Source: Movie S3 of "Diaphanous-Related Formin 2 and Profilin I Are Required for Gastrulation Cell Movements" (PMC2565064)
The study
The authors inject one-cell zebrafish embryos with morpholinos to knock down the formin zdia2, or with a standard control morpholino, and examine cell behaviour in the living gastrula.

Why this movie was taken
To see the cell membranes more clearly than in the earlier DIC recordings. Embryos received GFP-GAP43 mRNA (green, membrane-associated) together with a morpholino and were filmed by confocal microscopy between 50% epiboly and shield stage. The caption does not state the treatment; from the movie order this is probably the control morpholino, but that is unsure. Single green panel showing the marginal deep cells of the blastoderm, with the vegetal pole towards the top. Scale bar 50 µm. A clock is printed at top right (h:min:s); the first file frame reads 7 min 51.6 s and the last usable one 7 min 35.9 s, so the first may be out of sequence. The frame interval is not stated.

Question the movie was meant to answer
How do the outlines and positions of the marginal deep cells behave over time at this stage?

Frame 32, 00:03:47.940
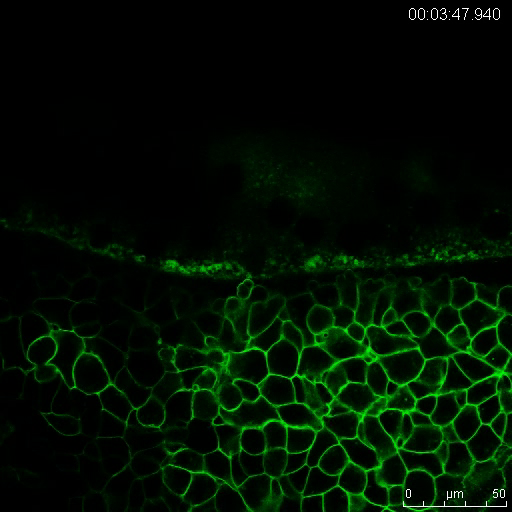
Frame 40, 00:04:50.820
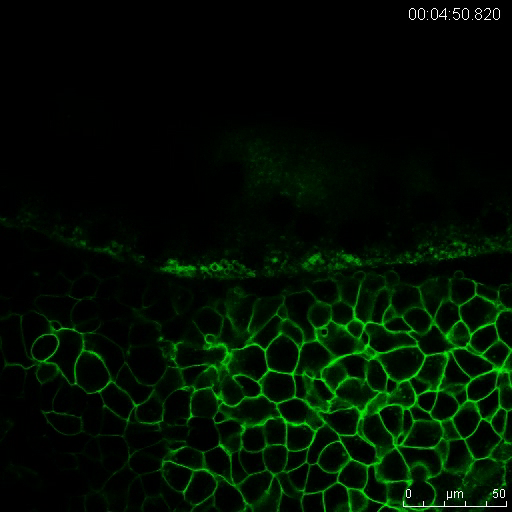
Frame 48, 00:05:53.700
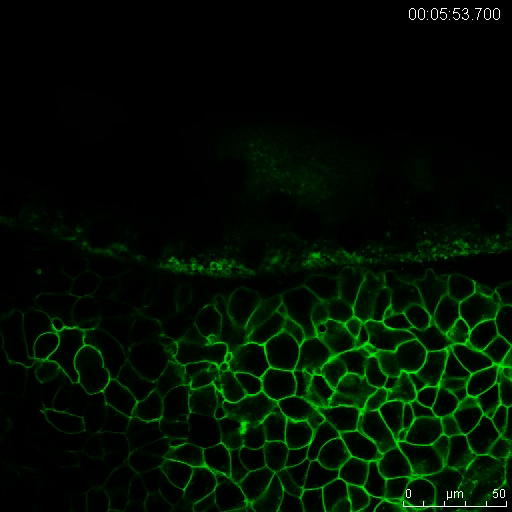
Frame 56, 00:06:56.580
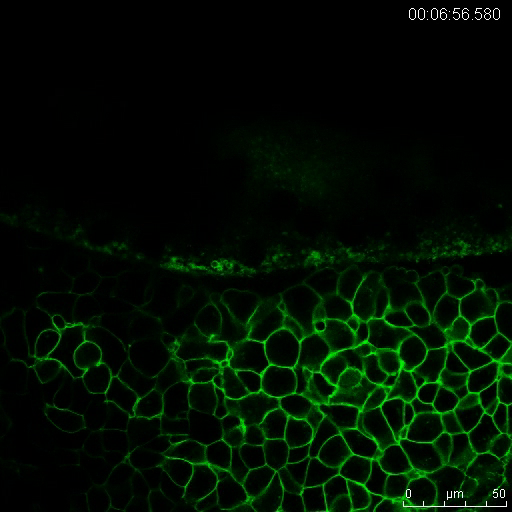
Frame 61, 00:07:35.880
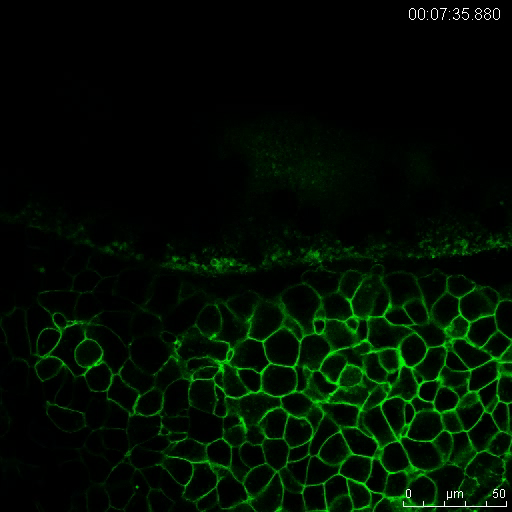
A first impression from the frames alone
A small dark-centred ring between packed cells grows slowly for about four minutes. Seen: a tiny membrane-rimmed dark spot appears near frame 30–31, inside an area of diffuse, probably grazed, membrane. It stays at the same junction, widens gradually to about 5 µm, and lengthens into an oval by frame 61. Edge blebs in the same movie come and go within about 8–60 seconds, so this is a different kind of structure. Inference: it could be an interstitial fluid pocket opening at a junction, a stabilised bleb, a large internalised vesicle, or the tip of a cell entering the plane. Its growth beside a cell whose profile is shrinking suggests that the departing cell leaves a fluid space behind.

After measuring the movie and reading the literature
Small growing ring between cells, identity undecided
In one living zebrafish gastrula a tiny membrane-rimmed dark spot appears between packed cells and widens over four minutes to about five micrometres; the growth is real, but a single optical plane cannot tell a cell tip from a fluid pocket, vacuole or bleb, and nothing shows that a departing cell left a space behind.

What this ring is remains untested: the movie has one optical plane, no fluid tracer and no cell marker. It is one ring in one embryo.

What is seen is solid. A dark spot about 1.6 µm wide becomes stable at frame 31 (clock 3:40) in a hazy patch behind a rounded cell. It moves with the tissue and widens almost steadily to about 4.9 µm in four minutes; two further segmentations agree. 'Oval' overstates its final aspect ratio of 1.2.

The suggestion that a departing cell leaves fluid behind fails both quantitative checks. The rounded cell starts shrinking at the same frame and turns hazy, as if leaving the plane. But frame-to-frame changes do not mirror each other (+0.30, although the trends correlate at -0.98), and the ring gains 12 µm² while the cell loses 94. The ring's dark interior does not show fluid either, since cleanly cut cells are as dark.

My leading reading, about 40% and inferred, is the end of a cell or process entering or widening in the plane. In this movie 8 of 21 trackable small profiles, the ring and 7 others, more than doubled, and 5 more than halved. Five of the 7 others reached 29-61 µm² in that tracking (one of them only 23.5 in the rerun) and look by eye like cells or processes. Tissue drifts about 11 µm through the field. The ring is convex, unlike a passive cusped gap, and its late wall is near junction brightness.

Several results go against it. I compared the ring with the 7 other growers at matched size: it is rounder (circularity 0.86 against 0.65-0.80) and darker inside than all of them. Only one of those viewed looks ring-like. The ring is sharply dark from about 2 µm, where a blunt cell cap should be hazy; its wall was weak on one side midway; no large-cell track grew (0 of 7); and no cell body appears. So a fluid pocket (22%), a vacuole (20%) and a confined bleb (18%) stay open.

The likely zdia2-morphant movie has 0 growers of 8, but is dimmer and sampled differently, so no treatment effect follows. DIC movie S1 cannot test it.

The passages read in the paper cover marginal blebs; Figure S3 appears to show this control embryo before the ring, and Figure 6 shows DIC and bleb counts. Interstitial fluid here and up-and-down intercalation are published. Only this one time course is new.

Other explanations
- Interstitial fluid pocket at a junction, about 22%. For: dark interior, multicellular site, weak wall on one side at f43-50; interstitial fluid exists at this stage. Against: convex and round, not cusped; late wall junction-bright; interior no darker than cell interiors.
- 'Departing cell leaves the space behind', a subset of the pocket: 0 of 2 quantitative tests support it (step correlation +0.30, areas +12 against -94 µm²). Onset at the same frame and opposite trends do agree with it, in 1 case only.
- Vacuole or macropinosome inside the hazy neighbour, about 20%. For: lies within that cell's haze, with its own rim, and is the roundest and darkest of the growers. Against: ends against junctions with a junction-bright wall; no fusion event seen.
- Confined or stalled bleb, about 18%. For: blebbing tissue; roundness suggests internal pressure. Against: over 4 min against 8-60 s for edge blebs (first reader's figure, not re-measured); no neck seen.
- Noise, compression or a splice: excluded by about 30 consecutive frames and three segmentations.

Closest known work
Nearest opened:
- PMC5450835 (passages): dextran-labelled interstitial fluid between progenitors at the zebrafish germ ring, same stage and tissue. In what I read, no single pocket is followed for minutes.
- PMC3744077 (passages): deep cells intercalate up, down and sideways before 50% epiboly (first events 28% up, 41% lateral, 31% down), so profiles must enter and leave a plane. Tracks nuclei, slightly earlier stage.
Also opened, passages only:
- PMC12273642: blebs and surface fluctuations in ingressing margin cells.
- PMC2994655: bleb size and frequency in mesendoderm.
- PMC12448319: interstitial gaps in Xenopus gastrula.
- PMC10622550: osmotic pressure of blastula interstitial fluid.
- PMC3102083: intercellular bridges in zebrafish gastrula.
- PMC5364273: no match for interstitial or extracellular space.
Search openings only: PMC10656516, PMC8445475, microlumens.
Left as new: only the time course of one unidentified ring, 1.6 to 4.85 µm in about four minutes.

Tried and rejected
- Interior darkness as a fluid test: rejected, large cells reach the same minimum.
- Wall brightness as a one- or two-membrane test: only suggestive, expression varies and the free-edge reference is dim.
- Segmentation before frame 31 locks on to haze (9-21 µm²); not used.
- First all-profile tracking returned nothing; the rerun found the known ring.
- My earlier claim that the ring is not unusual: narrowed after a check. Growth is shared (8 of 21 tracks); its roundness and dark interior are not.
- Global focus drift: not inferable from 7 large-cell tracks.

